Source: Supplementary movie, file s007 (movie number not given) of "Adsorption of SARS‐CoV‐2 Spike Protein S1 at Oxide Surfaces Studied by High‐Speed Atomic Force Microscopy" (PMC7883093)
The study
The authors use high-speed atomic force microscopy (HS-AFM) in liquid to follow purified recombinant SARS-CoV-2 spike subunit S1 at two single-crystal oxides, Al2O3(0001) and TiO2(100), models for the native oxides of Al- and Ti-based objects, in three electrolytes. There are no cells or virions.

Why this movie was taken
It is one surface/electrolyte combination. The label reads 5 µg/ml S1 in 10 mM Tris, pH 7.5, at TiO2(100); no salt was added. It is a single panel of surface topography, without fluorescence; colour stands for height (brighter is presumably higher; no colour bar is shown). The 0 s image is the cleaned substrate in buffer before protein. Protein solution was then exchanged in, and the first scan with protein began 120 s after injection. Each scan is 1 × 1 µm, 512 × 512 pixels, 51.2 s per frame. The printed clock runs from 0 to 4249 s; many file frames are repeats. Scale bar 200 nm. Streaks, flattening artefacts and sample drift can occur.

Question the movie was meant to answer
How does the topography of this surface change over time with S1 in solution, and on what timescale?

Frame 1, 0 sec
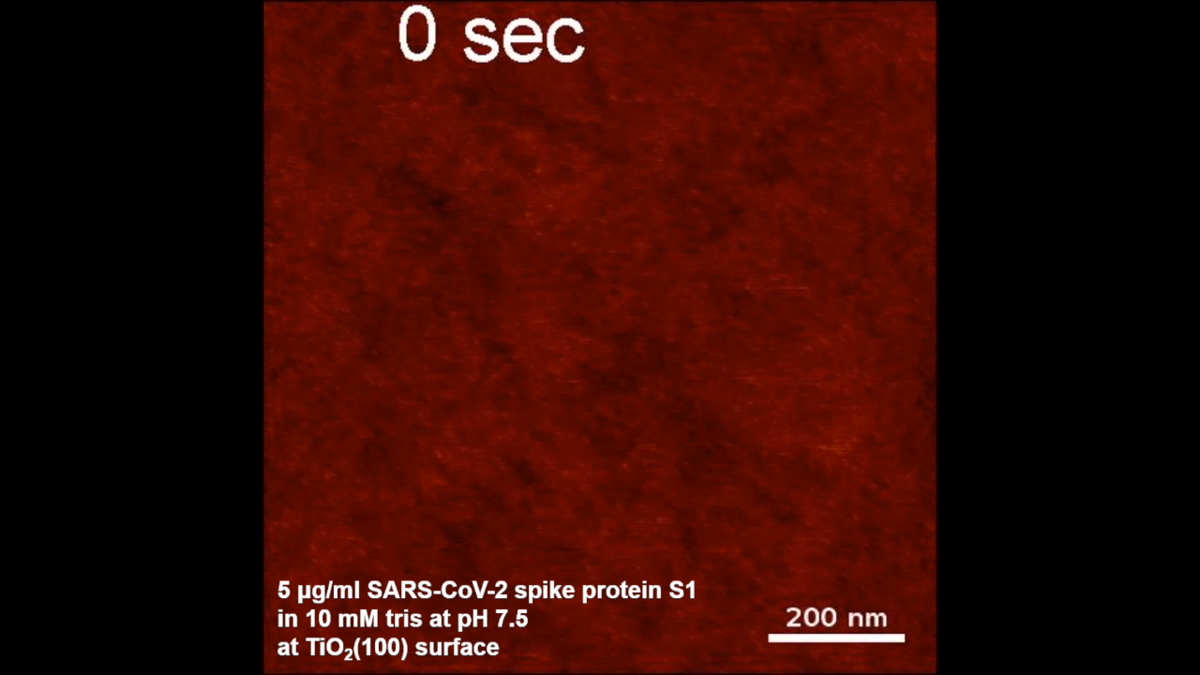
The film follows S1, the receptor-binding half of the SARS-CoV-2 spike, as a purified glycoprotein without virion or host cell. On a virus, S1 carries the N-terminal domain and the domain that binds ACE2, and S2 anchors it. Here its partner is a TiO2(100) crystal, a stand-in for the oxide skin on titanium objects. Adsorption depends on diffusion to the wall, charge, hydrogen bonding and dispersion forces, and on whether the bound protein can relax and spread.

In other work, TiO2 is usually mildly negative at pH 7.5. The receptor-binding domain within S1 is basic (measured isoelectric point near 8.8), whereas the whole spike trimer is calculated to be almost neutral near this pH (7.3) [PMC10460073]. A positive patch could therefore be drawn to the oxide even if S1 carries little net charge. With only 10 mM Tris, screening is weak and charge should act over a few nanometres. The experiment asks whether S1 collects here, how fast, and as scattered molecules, clusters or a film.

At present the oxide is protein-free and sets the baseline: it shows only low, diffuse relief with shallow darker patches, and no population of discrete raised particles. S1 should be several nanometres wide, a few pixels here, so lasting molecules could stand out against this texture. Brief horizontal streaks follow the scan lines and cannot be protein, since none has been added.

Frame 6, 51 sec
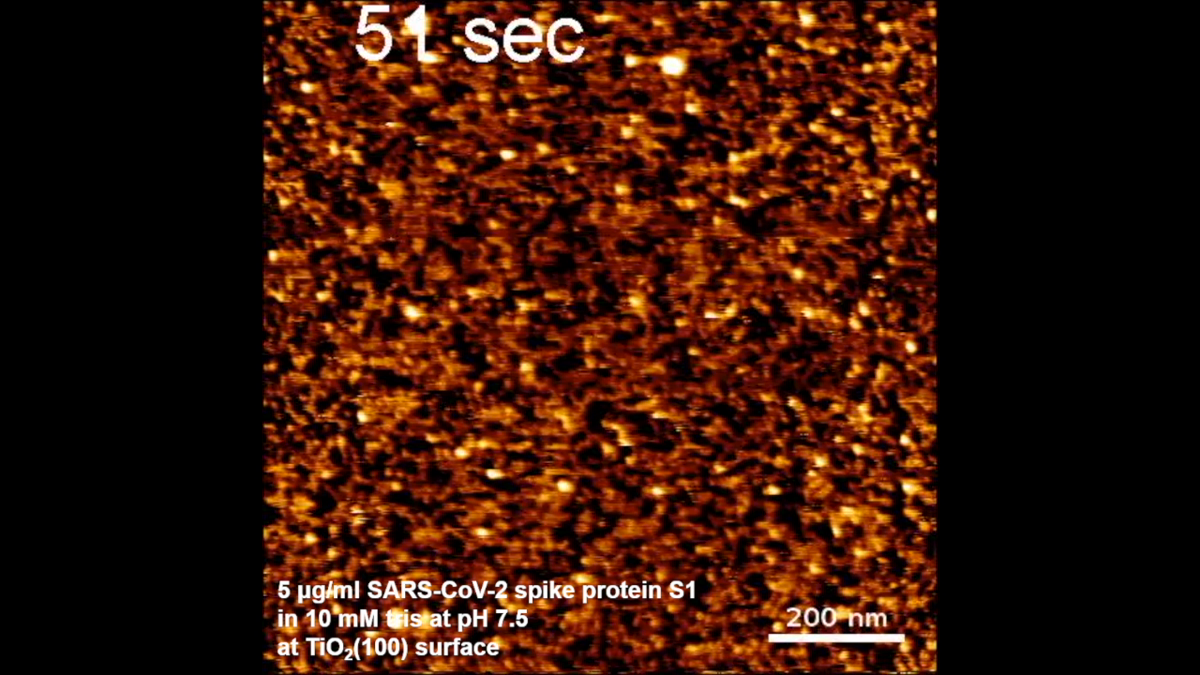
S1 has adsorbed quickly and densely: the nearly featureless oxide is now covered by a rough, broken layer of raised grains and short, joined strands, with low gaps between them. The build-up itself went unseen, because this first protein scan began 120 s after injection. Coverage looks similar from one end of the scan to the other, so most of this layer probably formed before imaging.

That speed is plausible. By my estimate, at 5 µg/ml (roughly 65 nM), diffusion alone could bring a few thousand molecules to each square micrometre in two minutes, if most stick. This fits the attraction suggested earlier, but does not show that charge causes it.

Many grains span about 15–25 nm, so they may be small clusters or single S1 molecules broadened by the tip. The scattered higher spots, including one large one, are probably aggregates or stacked protein. The gaps may be bare oxide or flatter, spread protein; without a height scale, coverage is uncertain.

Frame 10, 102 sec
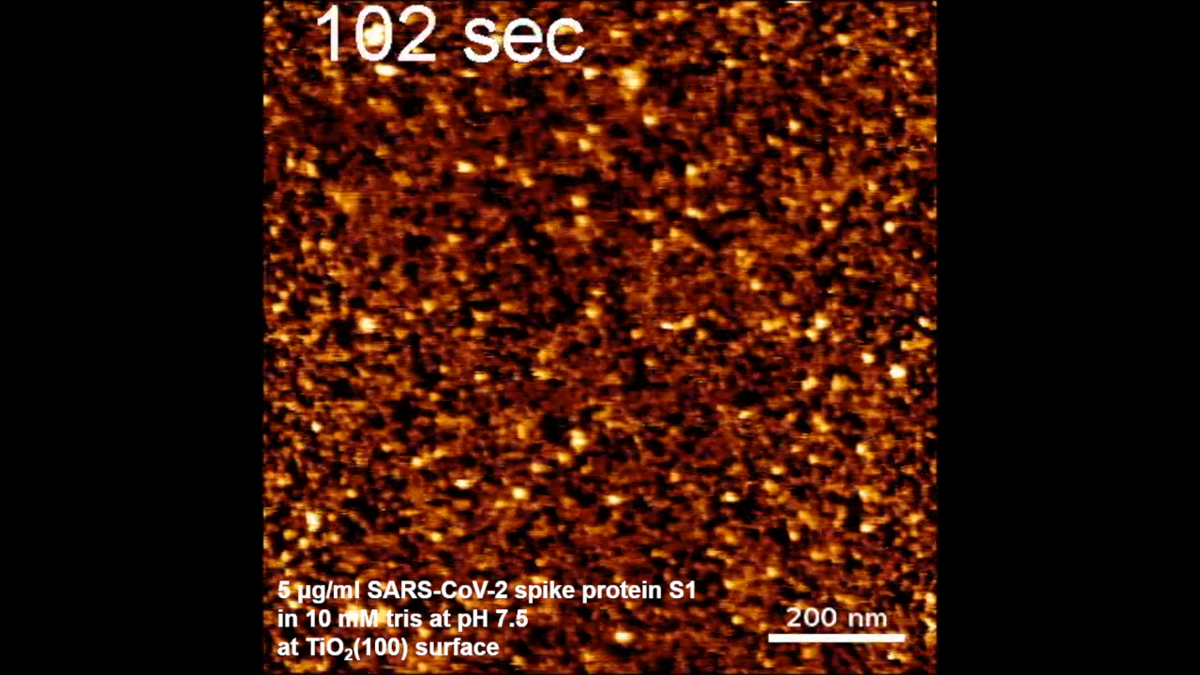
The adsorbed S1 is mostly holding its place rather than wandering over the oxide. The whole pattern has drifted about 65 nm with the sample. Once that is allowed for, roughly four in five of the tallest grains, with short joined clusters and some individual low gaps, line up with those of the previous scan. Most of this layer therefore survives about 50 s of tapping by the tip, which suggests several contacts per molecule or support from crowded neighbours. It does not tell us which forces hold it, or rule out exchange between similar molecules.

The large high spot now looks lower and more irregular. It may be a loosely attached aggregate that has spread or lost material, although altered tip tracking could do the same. A few neighbouring grains look slightly taller, but these changes are near scan-to-scan variation.

The deep gaps have shrunk slightly, from about 23% to 20% of the scan. S1 may still be landing in them or spreading into them; one pair of scans is too short to tell this from variation, but the layer should not yet be called saturated.

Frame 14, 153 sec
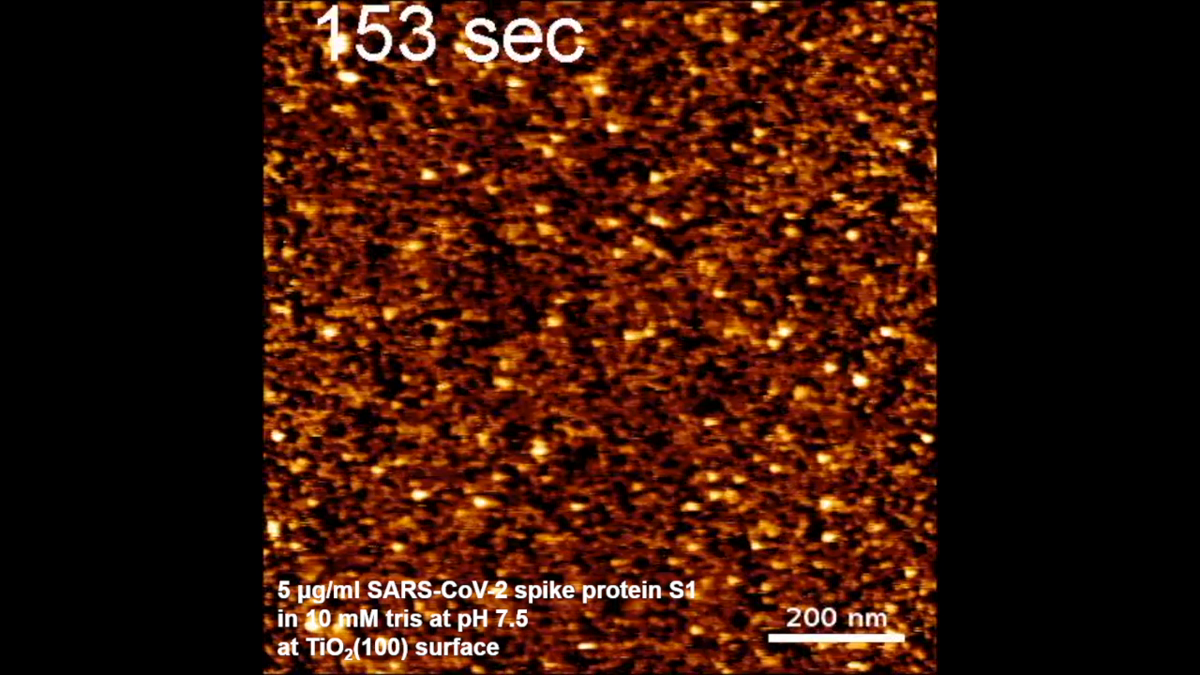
The S1 layer is again persisting rather than building up. After allowing for roughly 55–60 nm of sample drift, most tall grains reappear with the same neighbours. A bent two-part cluster, a pair of stacked grains and the groove beside an elongated grain all keep their relative positions, so these structures are held to the oxide or to one another firmly enough to last another scan. Random sideways diffusion would have scrambled such arrangements.

Change is limited to individual spots: one grain next to the stacked pair looks taller, while some other grains soften. These could be S1 landing on existing protein, or reorientation, but they are no larger than ordinary scan variation. The low gaps stay open, which is consistent with the remaining oxide being hard to reach or already carrying flat, spread protein.

Coverage still shows no clear gain, so slowed adsorption remains plausible. Slow relaxation or aggregation may only appear over longer times.

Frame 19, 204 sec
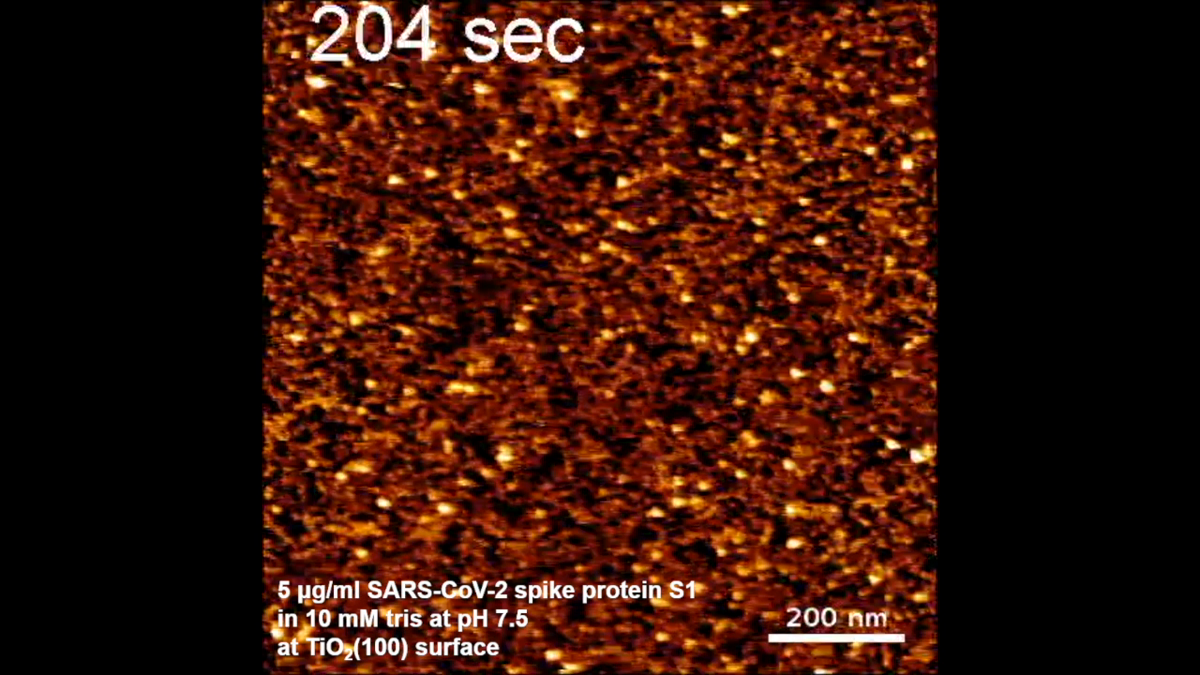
The S1 layer remains essentially anchored, but the low gaps between its grains are beginning to shrink. After about 50 nm of sample drift is allowed for, most tall grains keep their neighbours, including the stacked pair and the grain beside the groove. The deep gaps now take up about 17% of the scan, against 23% in the first protein scan. S1 landing in the gaps or bound S1 spreading into them would both do this; the drop is still small.

The bent two-part cluster has become much lower, while a grain elsewhere has become taller and longer along the scan direction. The cluster may have lost or rearranged its upper S1, and the other grain may have gained or reoriented a molecule. Tip tracking could produce either change, so one scan cannot show exchange with solution.

Drift has also brought a strip of newly scanned layer into view. Its grains and gaps look much like those in the repeatedly scanned area, which argues against the tip strongly clearing protein or blocking adsorption.

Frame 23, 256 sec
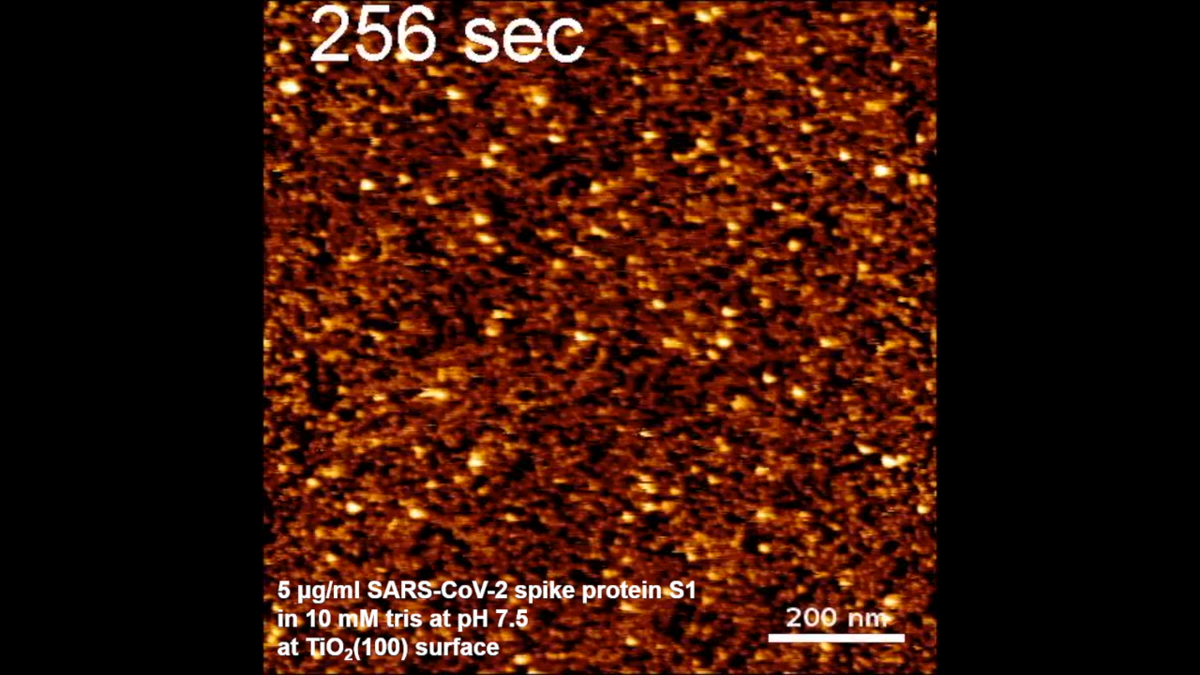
The S1 layer is still holding its arrangement, and coverage shows no clear gain. With about 40 nm of sample drift allowed for, most tall grains reappear with the same neighbours, including close pairs and a diagonal row of several grains. Many low gaps between them also stay open. This supports firm attachment to the oxide or to neighbouring protein.

Turnover appears only at single sites. A few grains have become lower and broader, one faint grain has grown clearly taller, and one tall grain is missing while another has appeared about 60 nm away. S1 could be leaving, landing or reorienting on the layer, or the tip could have knocked molecules loose. A direct hop between those two sites cannot be shown from scans this far apart.

The grain that lengthened along the scan direction remains elongated. That makes a momentary tracking slip less likely, but its edges are streaked, so it may hold loosely bound protein that the tip drags.

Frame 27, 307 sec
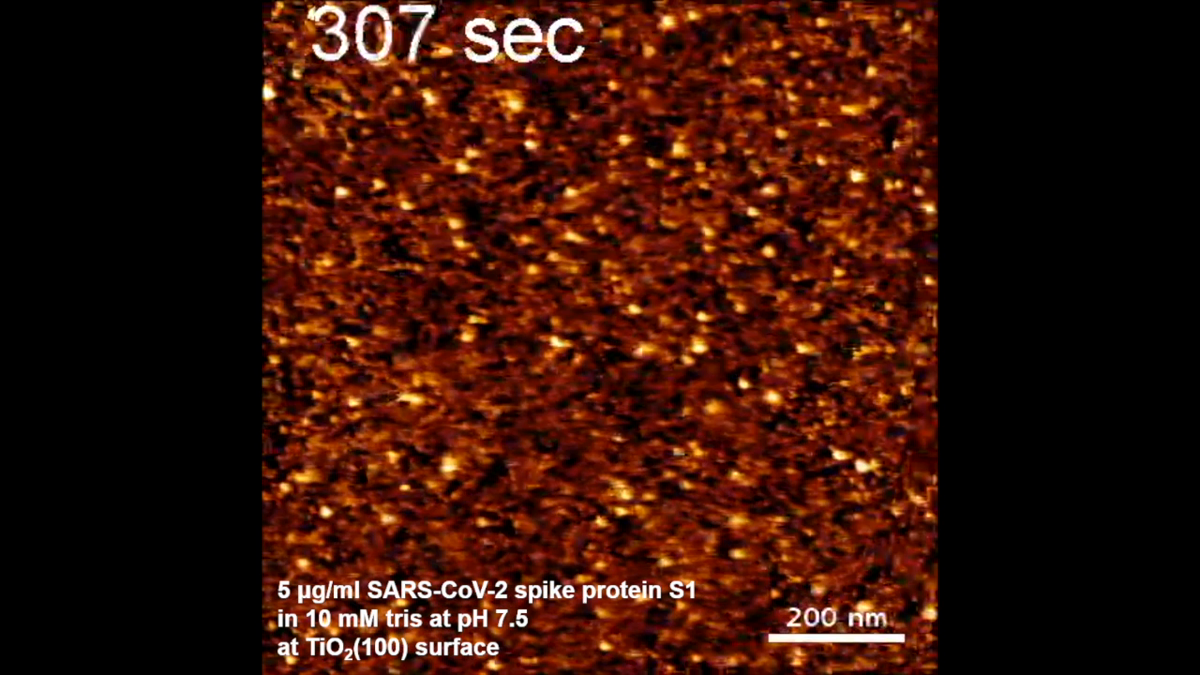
The tall S1 grains remain fixed in position and largely in orientation, while the small gaps between them have become shallower. With about 40 nm of sample drift allowed for, nearly all of the tall grains reappear with the same neighbours. A slanted, elongated grain near the middle of the scan also keeps its angle oblique to the scan lines, which suggests it is held at more than one point rather than pivoting on a single contact. With so few clear losses per 51 s scan, these tall structures probably stay bound for many minutes, although exchange among the lower grains could go unnoticed.

The grain that lengthened two scans ago is still there but less prominent, so it holds a lasting deposit, perhaps with a loose upper part.

The deep gaps have fallen from about 18% to 12% of the scan. Video compression has softened the finest texture and probably exaggerates this step. It does not explain the whole change, because the gaps had already been shrinking since the first protein scan. S1 settling into the gaps, or bound S1 spreading across them, would give this slow levelling.

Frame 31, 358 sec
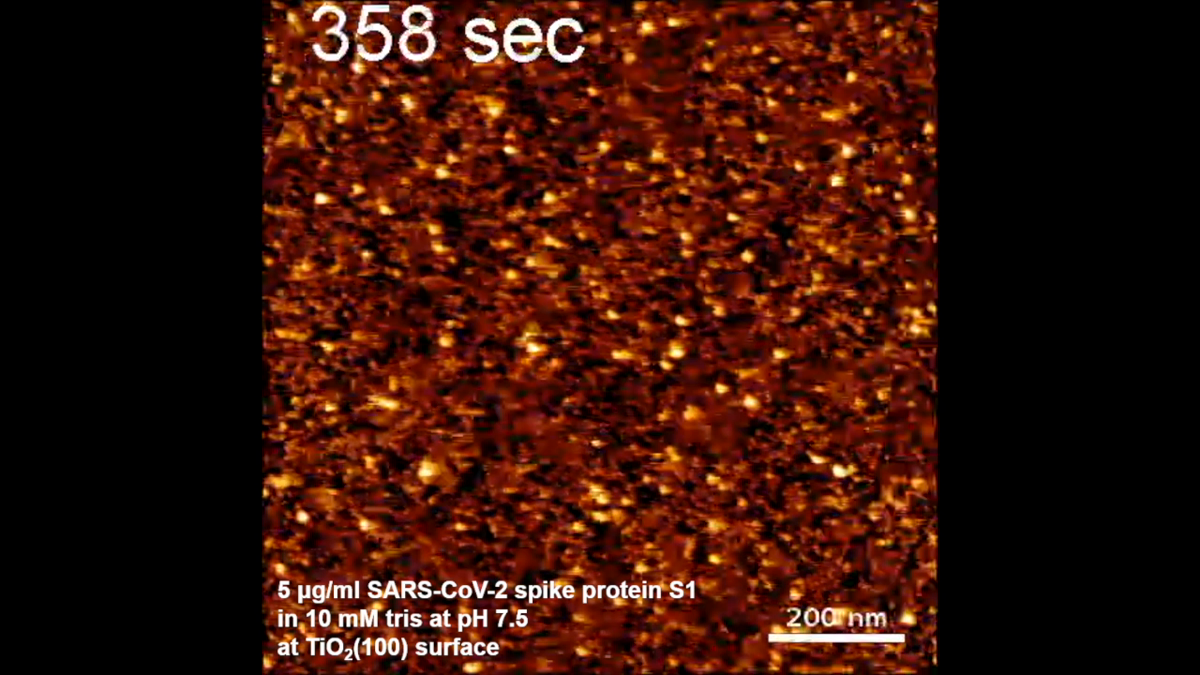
The tall S1 grains are still anchored, and the gaps between them remain shallower than in the first five minutes. Sample drift has slowed to about 30 nm per scan. Once it is allowed for, close pairs, a slanted grain near mid-field and the grain that earlier lengthened along the scan direction all reappear with their neighbours. Over about five minutes of imaging, then, much of this protein resists both desorption and the tip.

The small gaps look a little more distinct again over parts of the layer, but the deep ones still cover only about 12% of the scan, compared with 18% two scans ago. Blur alone should have reversed fully, so part of the change is probably real: S1 filling the gaps, or bound S1 spreading into them.

Single sites change too. One pair has lost height in its upper member, a slanted tail beside another grain has faded, and one grain stands out where none was obvious before. These could be loosely held S1 leaving, landing or reorienting, but one scan cannot separate that from tip effects.

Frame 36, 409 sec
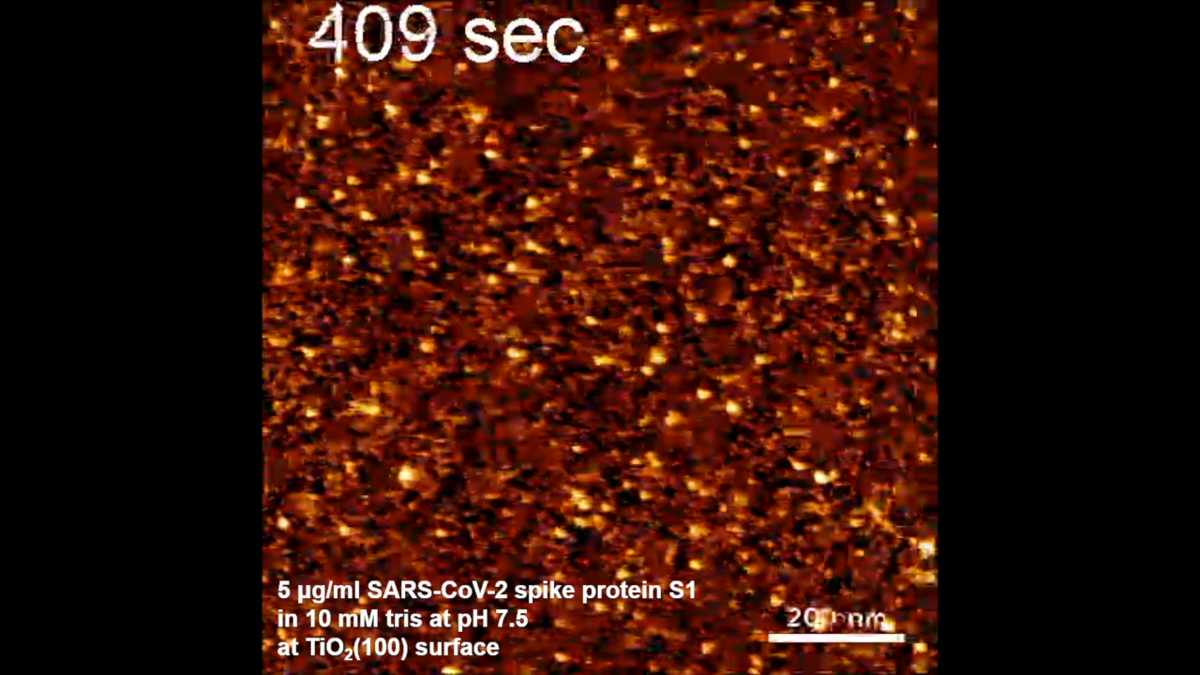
The adsorbed S1 is still firmly held, and the layer between the tall grains keeps levelling slowly. Once about 30 nm of sample drift is allowed for, nearly all the tall grains return with the same neighbours, including the tight pair near mid-field, the slanted grain and the large grain lower in the scan.

The pair that lost height in its upper member has not recovered. The lower grain remains distinct while only a dull patch lies above it, so loosely stacked S1 has probably left or flattened there while its better-anchored partner stayed. A few small grains have brightened beside existing clusters, perhaps newly bound S1, though most are no larger than normal scan variation.

The deep gaps now cover about 10% of the scan, less than half their share in the first protein scan. After its fast, unseen start, adsorption therefore seems to continue at a slower pace, with S1 fitting into the remaining gaps, or bound S1 relaxing into them. Without a height scale the two cannot be separated, and compression softens patches of the texture.

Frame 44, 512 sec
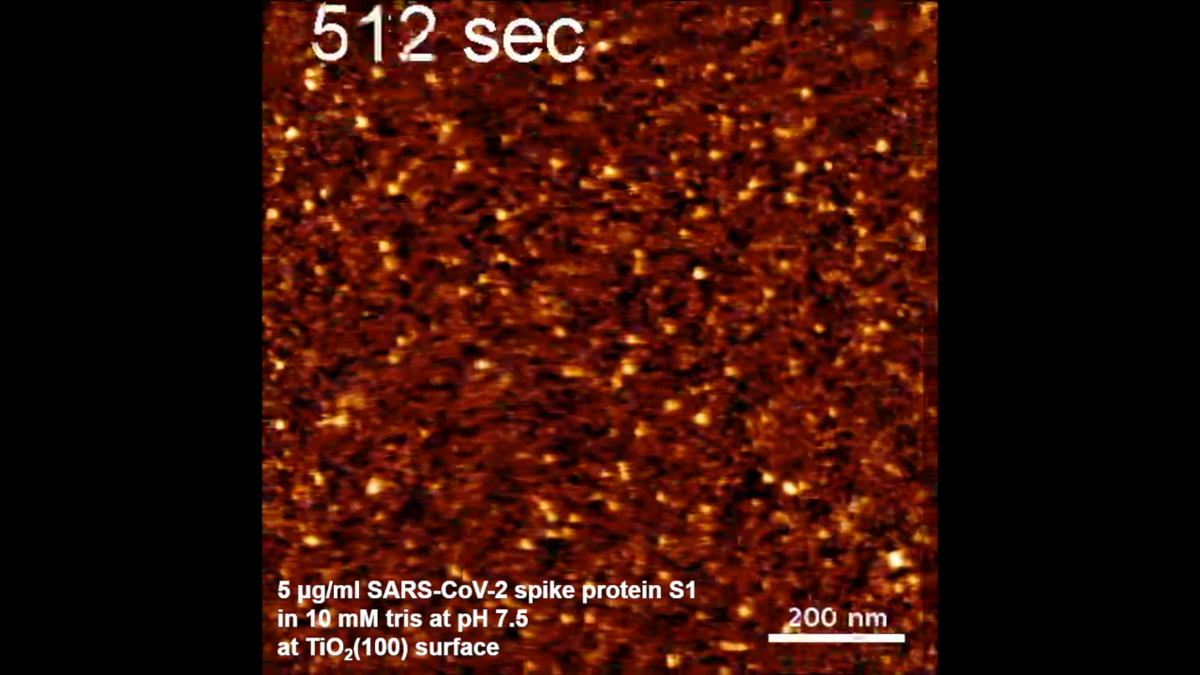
The tall S1 grains are still anchored after another two scans, and the layer between them has become more even as its gaps go on closing. Sample drift has slowed to about 25 nm per scan. With it allowed for, the tight pair near mid-field, the two neighbouring grains below it and the large grain lower in the scan all return with the same spacing.

There are fewer prominent small grains, and the contrast between grains and gaps is shallower. The deep gaps take up about 8–12% of the two new scans, continuing a fall from 23% that began with the first protein scan. A steady decline like this fits slow filling of the gaps by S1, or spreading of bound molecules, better than a sudden change in display. Grain width is unchanged, so a blunter tip is an unlikely cause. Compression may still exaggerate the smoothness of single scans.

At one site, a slanted tail beside a tall grain has become a compact grain lasting both scans, perhaps S1 that reoriented or landed there.

